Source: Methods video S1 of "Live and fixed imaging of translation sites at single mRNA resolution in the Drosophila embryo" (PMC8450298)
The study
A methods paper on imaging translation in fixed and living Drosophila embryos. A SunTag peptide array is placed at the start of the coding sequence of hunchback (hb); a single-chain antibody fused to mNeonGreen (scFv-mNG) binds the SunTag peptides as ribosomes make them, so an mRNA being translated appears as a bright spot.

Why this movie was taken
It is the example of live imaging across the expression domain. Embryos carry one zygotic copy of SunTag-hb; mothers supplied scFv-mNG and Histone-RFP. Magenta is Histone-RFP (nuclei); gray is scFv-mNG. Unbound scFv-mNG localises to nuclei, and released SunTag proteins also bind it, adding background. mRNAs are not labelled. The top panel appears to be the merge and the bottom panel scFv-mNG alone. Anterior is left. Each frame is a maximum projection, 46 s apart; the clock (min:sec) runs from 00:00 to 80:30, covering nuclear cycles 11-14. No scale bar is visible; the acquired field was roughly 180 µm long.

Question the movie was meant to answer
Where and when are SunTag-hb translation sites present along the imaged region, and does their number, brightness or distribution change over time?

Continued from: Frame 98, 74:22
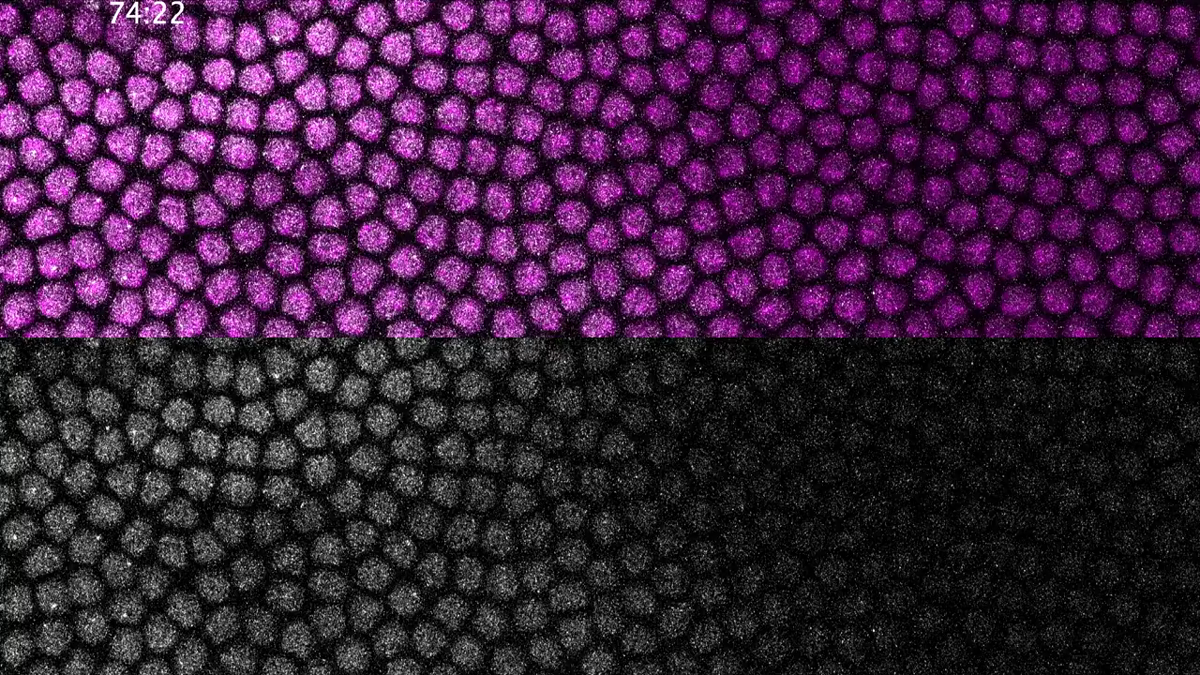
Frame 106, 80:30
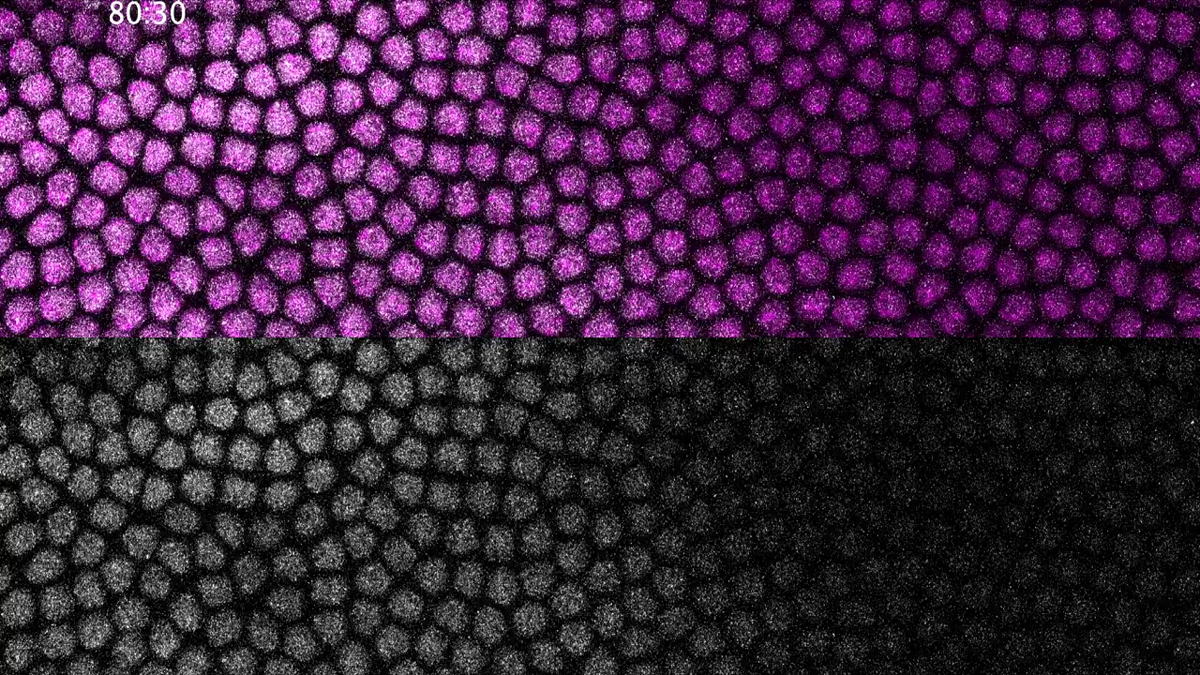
The hb domain ends the movie as a stable field of nuclei retaining scFv-mNG, with almost no visible translation. Their fill changes little from 74:22, so accumulation is slowing toward a plateau, probably because the supply of new SunTag-Hb has dwindled and import, turnover and bleaching roughly balance. The fill still fades over a few nuclear rows near mid-field, and posterior nuclei remain faint. All nuclei stay in interphase, with only slight rearrangement.

Isolated bright spots flicker among the anterior nuclei without persisting as a group, and even fewer remain by 80:30. No later band forms, so the transient band at 51:22-53:40 is the only candidate for the posterior band reported in related work.

Across the movie, hb translation rises after the first two divisions within an anterior domain ending near mid-field, peaks in cycle 13, and in cycle 14 retreats to a short-lived band at the domain's posterior edge before largely shutting down. Without labelled mRNA, transcript loss and translational repression remain indistinguishable, although reported hb mRNA persistence until 20-30 min into cycle 14 (PMC3639989) favours a fall in translation for the early part of the shutdown.

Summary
The syncytial embryo transcribes SunTag-hb in its anterior nuclei, probably under Bicoid control, and ribosomes translate the exported mRNAs in shared cytoplasm. Nascent SunTag peptides gather scFv-mNG, marking polysomes. Sparse anterior spots are present at 00:00, in apparent cycle 11. They multiply through cycle 12, crowding the cytoplasm by 14:34-16:06. After division, a new wave follows nuclear re-formation by a few minutes, consistent with fresh mRNA production, and peaks at 30:40-31:26 in cycle 13. Bright spots then fall to about half by 36:02, before mitosis begins, leaving a steady haze.

Two mitotic waves converge by 44:28, and all nuclei here are cycle 14 daughters by 45:14. No comparable burst follows. Anterior spots fade while spots increase modestly just beyond mid-field, so at 51:22-53:40 they form a loose band straddling mid-field, which then dwindles by 58:16. From about 54:00 anterior nuclei fill with scFv-mNG, probably by importing finished SunTag-Hb. At 80:30 that fill fades near mid-field, close to the earlier translation boundary, while few translation spots remain.

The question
Partly answered. Translation sites occupy the anterior half, with an edge near mid-field and few beyond it (29:54). They are sparse at 00:00, rise during cycle 12 and again during cycle 13, peak at 30:40-31:26, and are nearly gone by 80:30. The location and overall rise and fall are clear. The late redistribution to a band at the domain's posterior edge (51:22) is visible but brief: anterior spots vanish first and the edge spreads two or three nuclear rows posteriorly. Brightness is least secure: released SunTag protein adds haze and may deplete probe, so dim polysomes could be missed from 36:02. Unlabelled mRNA prevents separating transcript loss from translational repression, although in other work mature hb mRNA decays only after 20-30 min of cycle 14 (PMC3639989), later than the band disappears here.

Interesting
1. Anterior nuclei gain scFv-mNG from about 54:00 while posterior nuclei stay faint. They probably store SunTag-Hb, recording past translation; I am fairly confident. The gain exceeds what the visible cytoplasm loses, so some may come from deeper cytoplasm or unseen translation. Hb antibody staining, and a SunTag reporter lacking nuclear localisation, would test this.

2. Bright spots fade within cycle 13 interphase (31:26-36:02), whereas cycle 12 polysomes last into metaphase. Neither the haze between polysomes nor the signal over anterior nuclei changes much as they fade, so growing probe depletion is not clearly supported; reduced ribosome loading, or mRNA loss after transcription stops, is at least as likely. Raising scFv-mNG dose should rescue the spots if probe limits them; smFISH in timed embryos would measure mRNA and the fraction translated.

3. As the last patch divides, nuclei are pushed away from it: the posterior half moves roughly 5-7 µm posteriorly by 44:28, and anteriormost nuclei move anteriorly at 44:28-46:00. Recoil toward the patch starts at the posterior edge by 46:00 and has reached nuclei just posterior to mid-field by 47:32. Spindle pushing followed by cortical relaxation could explain this. The movement is clear, but its mechanism is uncertain. Imaging microtubules and cortical myosin, then perturbing each acutely, would test it; tracking translation spots would show whether cytoplasm moves too.

